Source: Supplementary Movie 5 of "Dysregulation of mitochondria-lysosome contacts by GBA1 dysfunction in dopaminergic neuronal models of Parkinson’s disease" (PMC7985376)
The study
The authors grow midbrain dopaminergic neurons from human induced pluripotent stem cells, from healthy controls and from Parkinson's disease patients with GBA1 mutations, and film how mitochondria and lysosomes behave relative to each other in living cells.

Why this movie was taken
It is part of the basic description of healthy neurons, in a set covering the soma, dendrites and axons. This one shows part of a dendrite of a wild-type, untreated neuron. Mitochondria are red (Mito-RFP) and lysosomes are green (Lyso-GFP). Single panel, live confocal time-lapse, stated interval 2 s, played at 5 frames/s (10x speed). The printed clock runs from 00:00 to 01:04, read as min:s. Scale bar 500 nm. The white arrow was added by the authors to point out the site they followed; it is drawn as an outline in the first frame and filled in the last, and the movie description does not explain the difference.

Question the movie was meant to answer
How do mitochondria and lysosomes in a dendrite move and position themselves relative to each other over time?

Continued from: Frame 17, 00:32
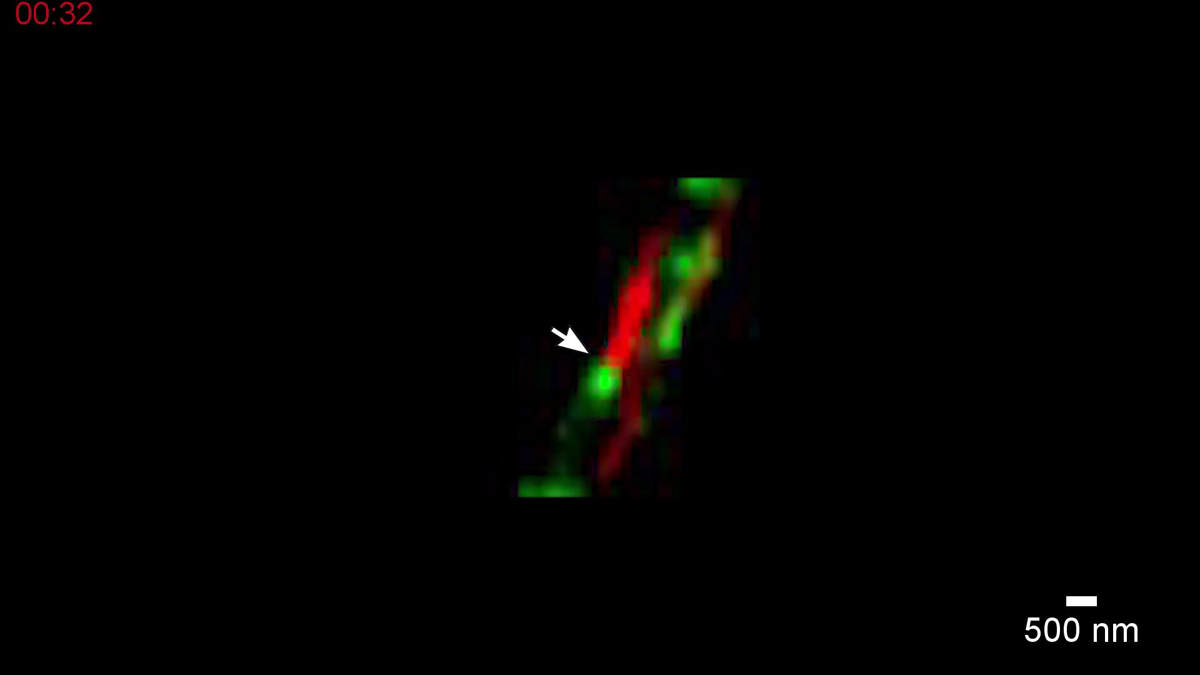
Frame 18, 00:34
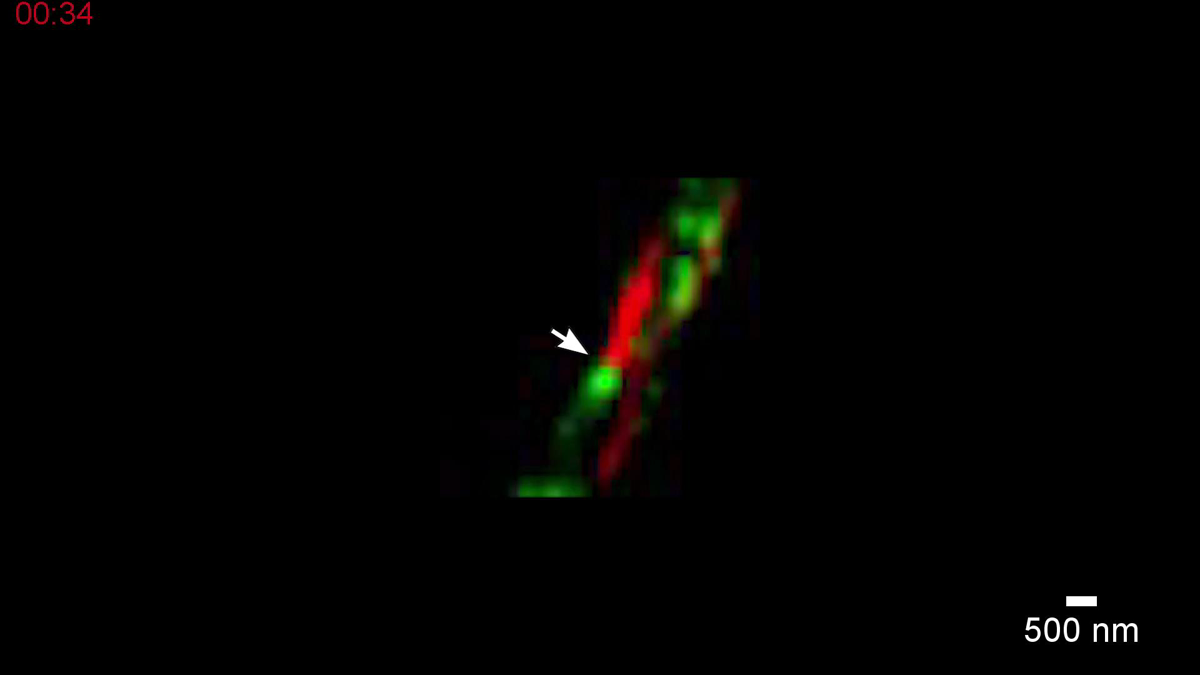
The marked lysosome stays docked at the mitochondrial tip, with no measurable shift of either organelle, while lysosomes beside the mitochondrion rearrange within 2 s. The pair has now held for about 14 s, keeping its narrow mixed edge. This lengthens the case for a small local contact, but with both partners still, it cannot exclude a stalled lysosome.

The lysosome that had come back toward the pair probably turned again: its site is empty, and an elongated body now lies about 0.7-0.8 µm nearer the far end. The lysosome ahead of it seems to shift about 0.6 µm the same way. At 0.3-0.4 µm/s this fits brief motor-driven runs with reversals. However, the far-end lysosomal signal also dims, so lysosomes entering from there and mixing with the others could give the same pattern.

The vacated site uncovers a faint, unmoved stretch of the parallel mitochondrial chain, so that overlap was passing traffic rather than lasting attachment.

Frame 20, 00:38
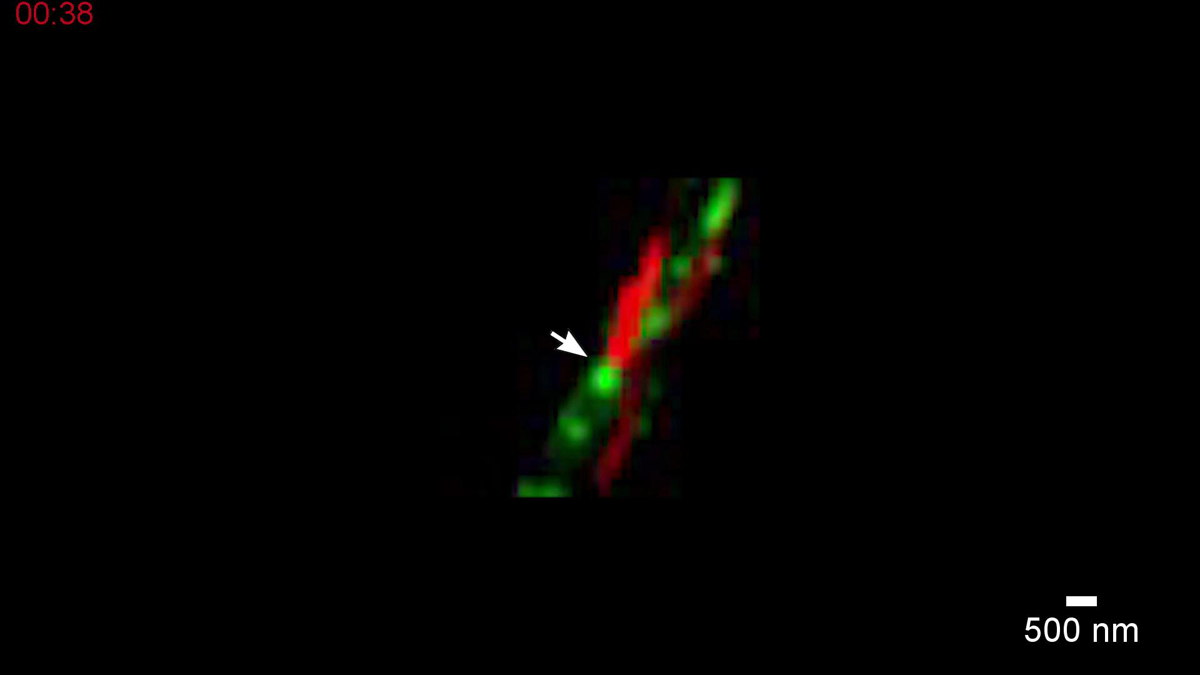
The marked lysosome remains docked at the mitochondrial tip, so the pair has held its narrow mixed edge for about 18 s while lysosomes on both sides redistribute. This further favours a small stable contact, though a stalled lysosome next to a resting mitochondrion still fits.

The elongated lysosomal body beside the mitochondrion spreads into a dimmer patch by 00:36, then into two spots about 0.9 µm apart, one lying roughly 0.7 µm back toward the marked pair. Separate vesicles moving apart, or fission of one, could both explain this. The far-end lysosomes meanwhile merge into a streak that shifts about 0.5 µm outward, so traffic again runs both ways. As they clear, they uncover the unmoved parallel chain, as before.

Beyond the tip, a dim lysosome becomes distinct and ends up nearly 1 µm from the marked one, which loses its faint tail. It probably came into focus; budding from the marked lysosome is possible. The mitochondrion's thin extension brightens without lengthening, probably by tilting into focus.

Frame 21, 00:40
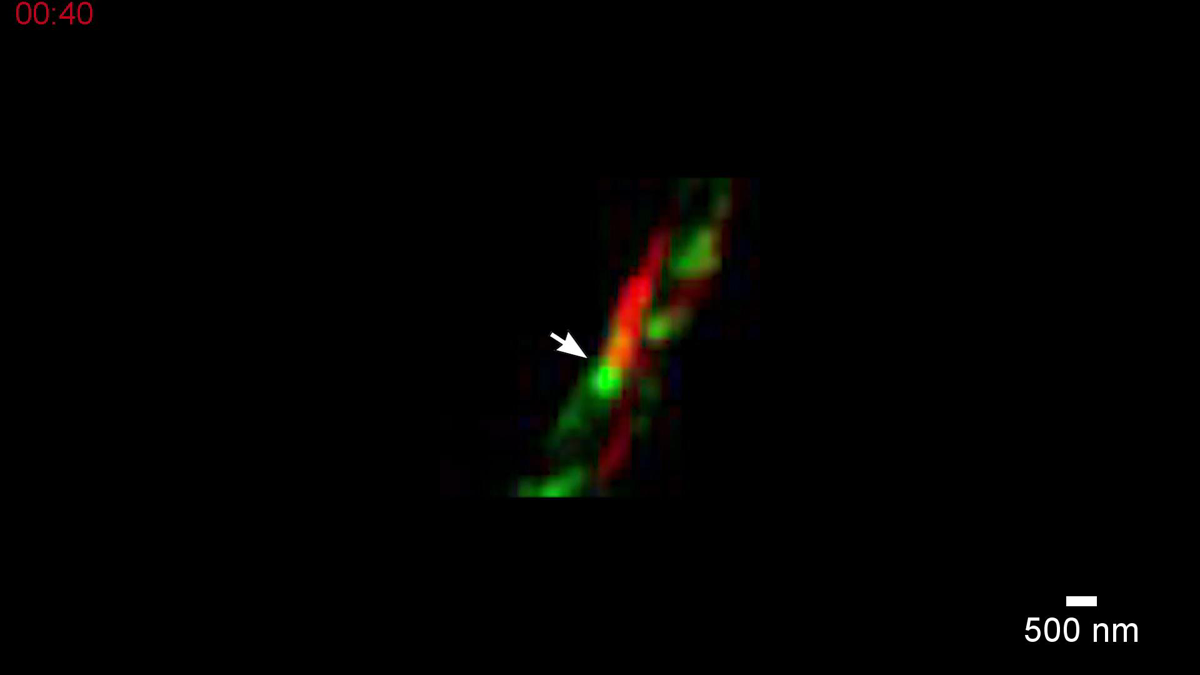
The marked lysosome stays docked at the mitochondrial tip without measurable movement, bringing the hold to about 20 s, but lysosomal signal now also overlaps the mitochondrion's near 0.7 µm. Because the docked lysosome has not moved, it did not slide onto the mitochondrion. More likely, another lysosome is passing above or below, as the brief overlap at 00:28-00:30 suggested, although a tubule or wider contact extending from the docked one would look similar. Only persistence would favour real contact.

The far-end streak is replaced by a compact body about 0.9 µm closer in, where a dim lysosome lay before. At roughly 0.45 µm/s this fits a motor-driven reversal, probably ending in clustering with that lysosome, while the lysosome beside the mitochondrion barely shifts. At the opposite end, the distinct lysosome beyond the tip fades as lysosomal signal at the segment's edge extends toward it; it may have joined that group or left focus. The mitochondrion's thin extension dims without retracting, supporting tilt in depth.

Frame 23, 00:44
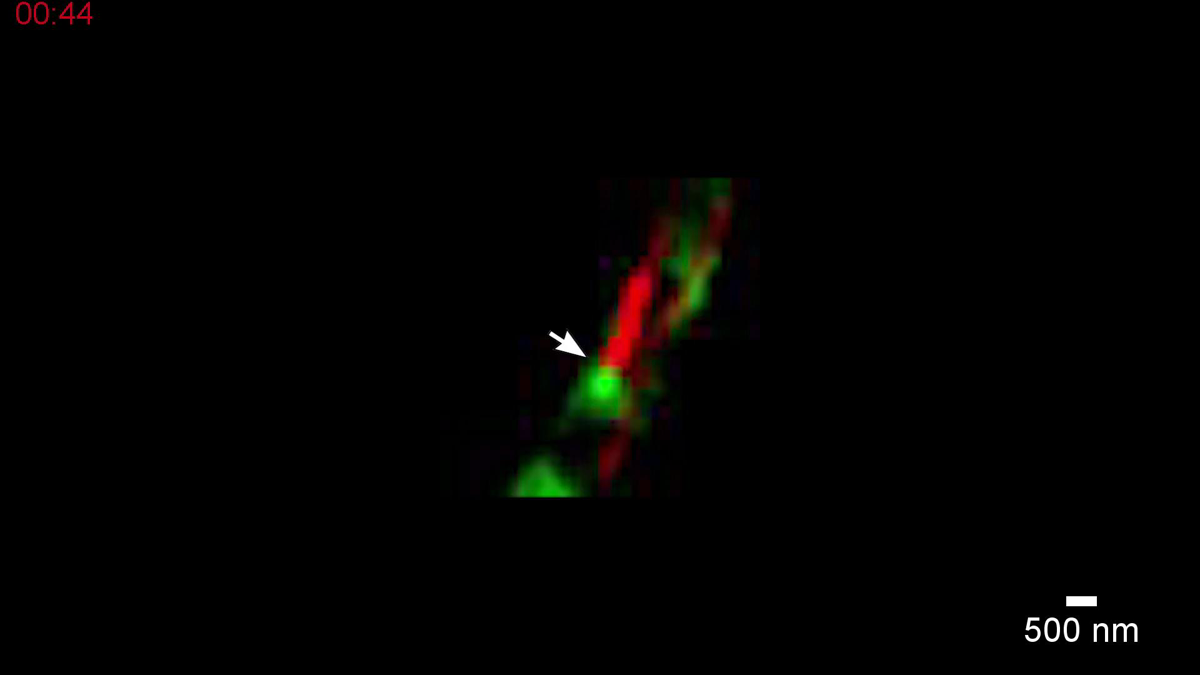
The marked lysosome stays at the mitochondrial tip, bringing the hold to about 24 s, while other lysosomes pass and regroup around it. The broad overlap seen at 00:40 has gone by 00:42 without the pair moving more than about 0.1 µm, so it was brief and probably passing traffic. Only a very thin mixed edge remains, leaving a small tip contact possible but unproven.

The lysosome beside the mitochondrion leaves its site and probably moves about 0.5 µm toward the tip by 00:42, perhaps passing it along the parallel chain by 00:44, where mixed signal appears just beyond. The far-end body then stretches along the chain, its brightest part about 0.5 µm closer in.

Beyond the tip, a dim lysosomal bridge linking the marked lysosome to the edge group brightens, then breaks. Signal collects around the marked lysosome and in a compact body at the edge, so vesicles probably moved apart, though a tubule could have retracted or broken.

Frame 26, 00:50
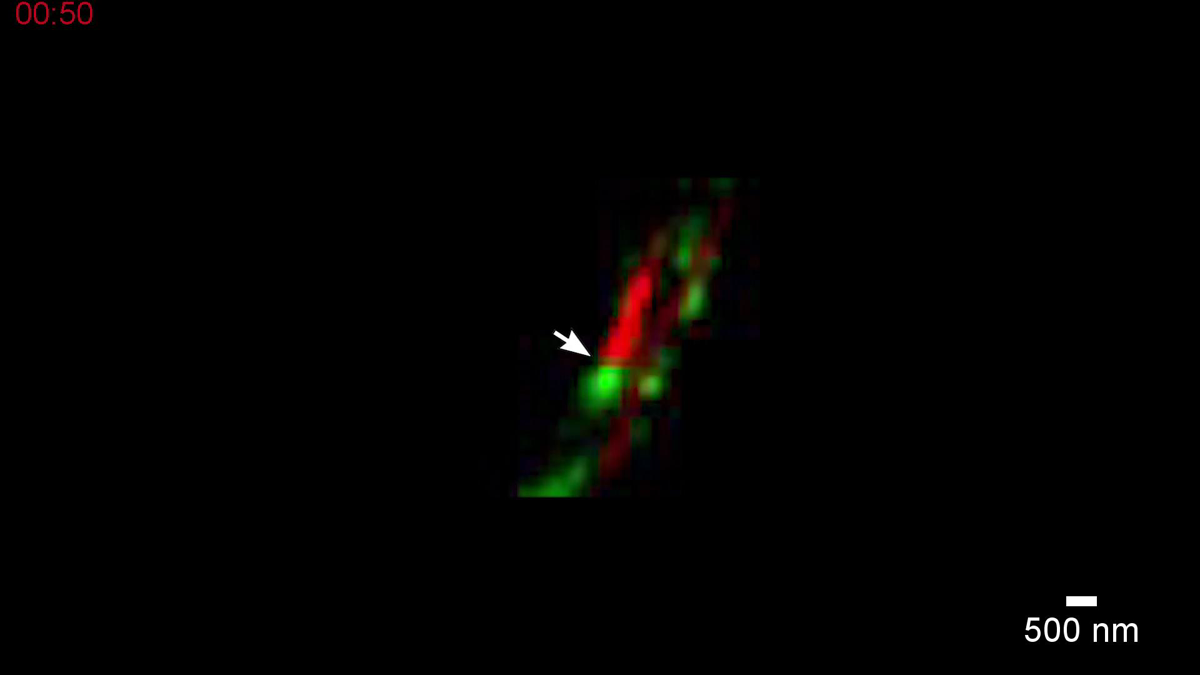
The marked lysosome stays docked at the mitochondrial tip, shifting less than about 0.1 µm. The pair has now held for about 30 s while traffic continues on both sides. The diffuse lysosomal halo around it thins, but the compact body and narrow mixed edge remain, so the halo was probably mostly passing vesicles. A small, stable contact remains favoured but unproven, since neither partner moves.

Another lysosome probably runs in along the parallel chain. At 00:46 the far-end body is stretched toward the tip. By 00:48 it is more compact, and a separate lysosome lies about 1 µm farther along, moving another 0.2-0.3 µm by 00:50 to stop about 0.7 µm from the marked one. About 0.5 µm/s followed by slowing fits motor-driven transport, though a faint vesicle coming into focus could look similar.

The opposite-end group reaches the parallel chain at 00:46, then draws back, so that overlap was brief, unlike the marked pairing.

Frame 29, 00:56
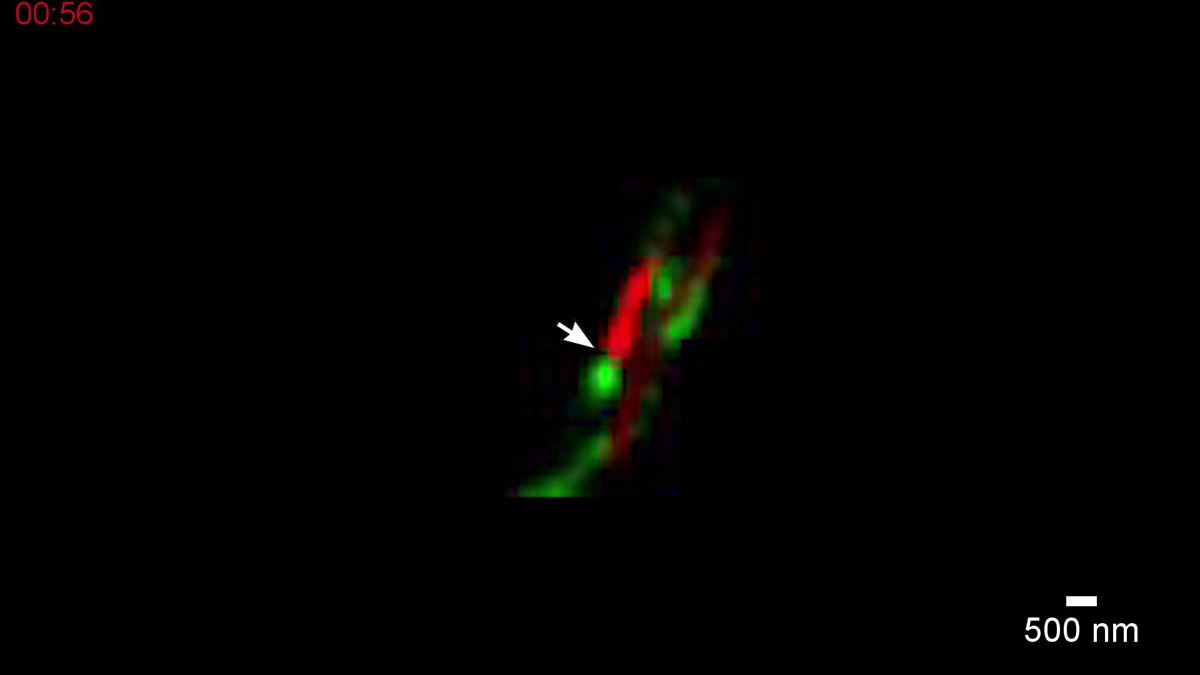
The marked lysosome stays at the mitochondrial tip, extending the hold to about 36 s, while the lysosomes around it leave or rearrange. Any shared shift is about 0.1 µm, too small to show one partner pulling the other. The halo keeps thinning, leaving a compact body abutting the tip with hardly any mixed signal but no clear gap. Broad overlap is therefore not needed for this pairing; a tiny contact and mere adjacency both still fit.

The lysosome that stopped on the parallel chain at 00:50 was probably only pausing. Its site clears by 00:52, and by 00:54 separate spots lie farther on, one of them right at the end of the parallel chain near the edge group. By 00:56 that group forms a streak reaching the chain, probably because the traveller joined it, though the group may have extended itself. In the same 2 s the end of the parallel chain, which had kept its place until then, draws back about 0.3 µm. It probably retracted as lysosomes met it, but its signal is dim and a tilt out of focus could look the same; nothing shows that a lysosome caused it.

Two far-end lysosomes move inward about 0.5-0.6 µm over 4 s, slower than earlier runs, one coming beside the marked mitochondrion's far end.

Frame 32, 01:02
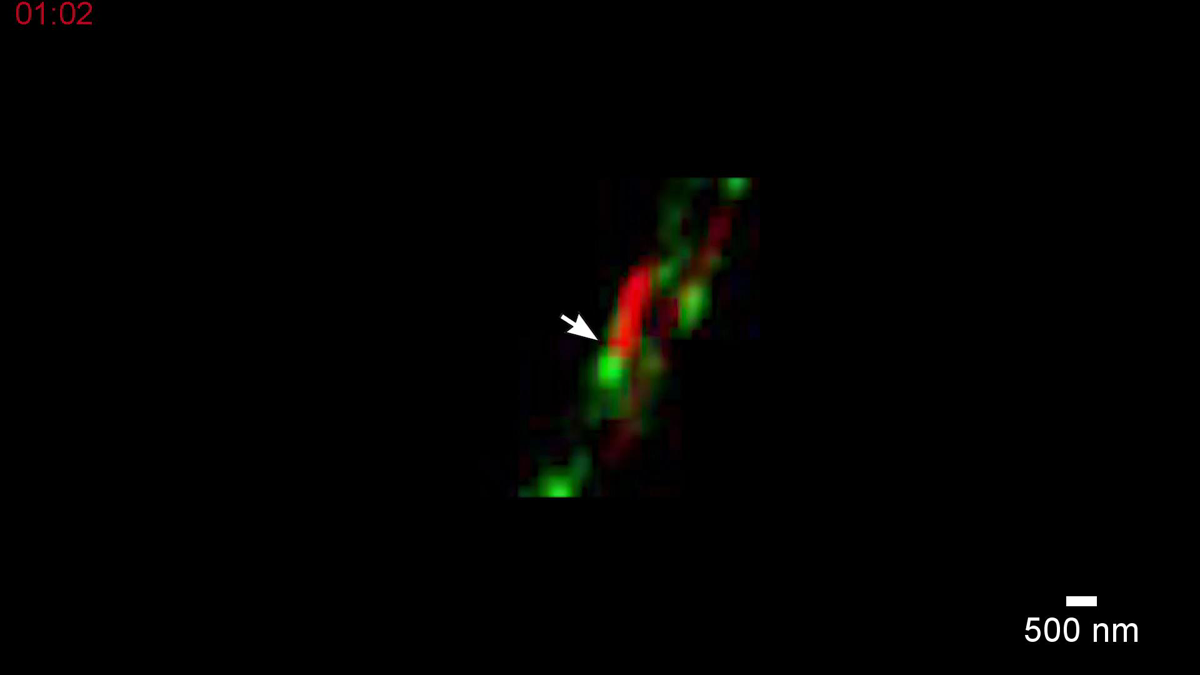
The marked lysosome stays at the mitochondrial tip, extending the hold to about 42 s, and between 01:00 and 01:02 both draw back along the dendrite together. The lysosome moves about 0.2 µm and the tip about 0.1 µm the same way, while the mitochondrion's far end does not follow, so the tip has probably shortened slightly. The tip's share is close to the smallest shift that can be trusted here, and added signal from a neighbour could exaggerate the lysosome's. A shared shift fits a small, flexible contact, but also a lysosome that follows the tip independently.

A small lysosome probably runs past the mitochondrion toward the tip, moving about 0.3-0.5 µm per 2 s. Mixed signal on the mitochondrion shifts the same way, from its far half to its near half and flank, as expected of traffic passing over it. Its outer neighbour stays, while lysosomal signal appears along the far-end chain and then at the segment's edge, probably by outward travel or new arrival.

At the opposite end, the streak leaves the chain, briefly bridges dimly to the marked lysosome, then breaks into a halo and a compact edge body. This repeats the 00:42-00:44 sequence, so lysosomes may repeatedly visit without displacing the marked one.

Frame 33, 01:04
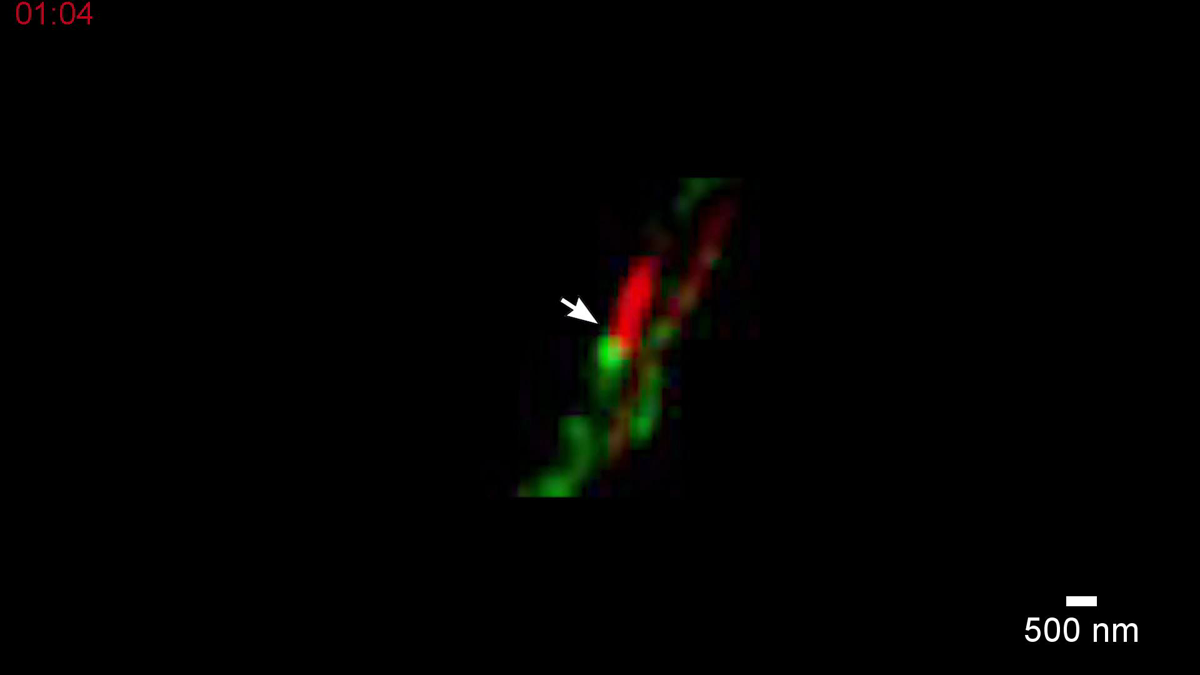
The marked lysosome and the mitochondrial tip keep drawing back together, ending the movie still paired after about 44 s at the tip. The lysosome moves another 0.2 µm and presses closer, while the tip shifts about 0.1 µm the same way and a small mixed patch returns between them. Over the last 4 s that makes about 0.4 µm for the lysosome and 0.2 µm for the tip, with the mitochondrion's far end in place, so real retraction of the tip is likelier than added signal from a neighbour. Unequal movement suits a flexible contact, but a lysosome creeping up independently still fits.

Around the pair, traffic continues: lysosomes near the far end largely clear, and a row or tubule now lies along the parallel chain past the tip. If they moved there, steps of about 0.7-1 µm imply 0.35-0.5 µm/s, plausibly motor-driven, though identities are uncertain. The edge group extends about 0.5 µm inward as the halo thins, probably gaining its vesicles.

Overall, most encounters here are brief while one persists. No release or fission is shown, and tethering remains unproven.

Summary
In this healthy dendrite, lysosomes move among mitochondria that mostly stay in place but whose tips can shift. Mitochondria supply local ATP and calcium buffering; lysosomes carry out degradation. A marked lysosome and a mitochondrial tip began as neighbours at 00:00. By 00:08 the tip had drawn back about 0.6 µm and the lysosome had moved about 1.1 µm to cap it. By 00:12 it had merged in view with another lysosome over the mitochondrion, so its identity is uncertain from then on; at 00:18 the signal slid back past the tip amid crowding. From 00:20 to 01:04 one lysosome stayed at the tip for about 44 s, and in the last 4 s both drew back again. Other lysosomes passed both ways, apparently at 0.3-0.5 µm/s with pauses and reversals, which fits motor-driven transport on mixed-polarity microtubules. Their overlaps with mitochondria mostly lasted seconds. The parallel mitochondrial chain kept its place until about 00:54, when its end drew back about 0.3 µm. A tether of the Rab7 type known from other cells could explain the lasting pair. So could stalling: dendritic lysosomes in rodent hippocampal neurons often stop at actin patches (PMC6669925). The movie shows no molecules, and no release or division is demonstrated.

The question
The movie answers this partly. It shows clearly that lysosomes are the more mobile partner and that their closeness to mitochondria varies: most encounters are brief, while one persists. The arrow is an outline only until 00:04 and filled from 00:06. In the companion soma movie, the outline brackets the contact before and after, so the authors probably count one contact from 00:06 to the end, about 58 s with no release seen. Stable contacts in other cells average about 60 s (PMC11772484), so this is not unusual. The shared shifts at the start and at 01:00-01:04 suggest linkage, although the unequal distances argue against a rigid one. The opening picture is repeated until 00:04, which leaves the first speed unknown. Confocal resolution cannot show membrane contact, vesicle identity is uncertain from 00:12, and one stretch of dendrite cannot say how common or long-lived such pairs are.

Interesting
First, the longest pairing sits at the mitochondrial tip, while overlaps along its sides pass. Tips may be preferred docking sites. In other cells, divisions near the tip depend on Fis1 (PMC11772484), which also recruits TBC1D15 to end contacts; whether that matters here is a guess. Confidence is low, from one pair. Mapping many contacts, with Drp1, Fis1 and Rab7 labelled and compared with randomized positions, would test it.

Second, tip and lysosome positions vary together. From 00:18 to 00:42 the tip creeps outward by about 0.3 µm, then draws back by 01:04, and from 00:20 the docked lysosome follows much the same course, while the mitochondrion's body stays. The parallel chain's end also draws back just as lysosomes meet it at 00:54-00:56. A flexible tether could couple lysosome movement to tip extension and retraction, or a lysosome could simply follow a tip that moves for its own reasons. Confidence is low to moderate, given small shifts, tilt and fading signal. Faster volumetric imaging with Rab7 or TBC1D15 perturbed would test it.

Third, lysosomal bridges reach the docked lysosome and break at 00:42-00:44 and 01:00-01:02. Lysosomes in other cells often tether to each other and release, and rarely fuse (PMC9437119), so these could be brief tethers, fusions exchanging content, or merely passing vesicles. Confidence is low. Photoactivating one lysosome's cargo and watching for transfer would distinguish them.

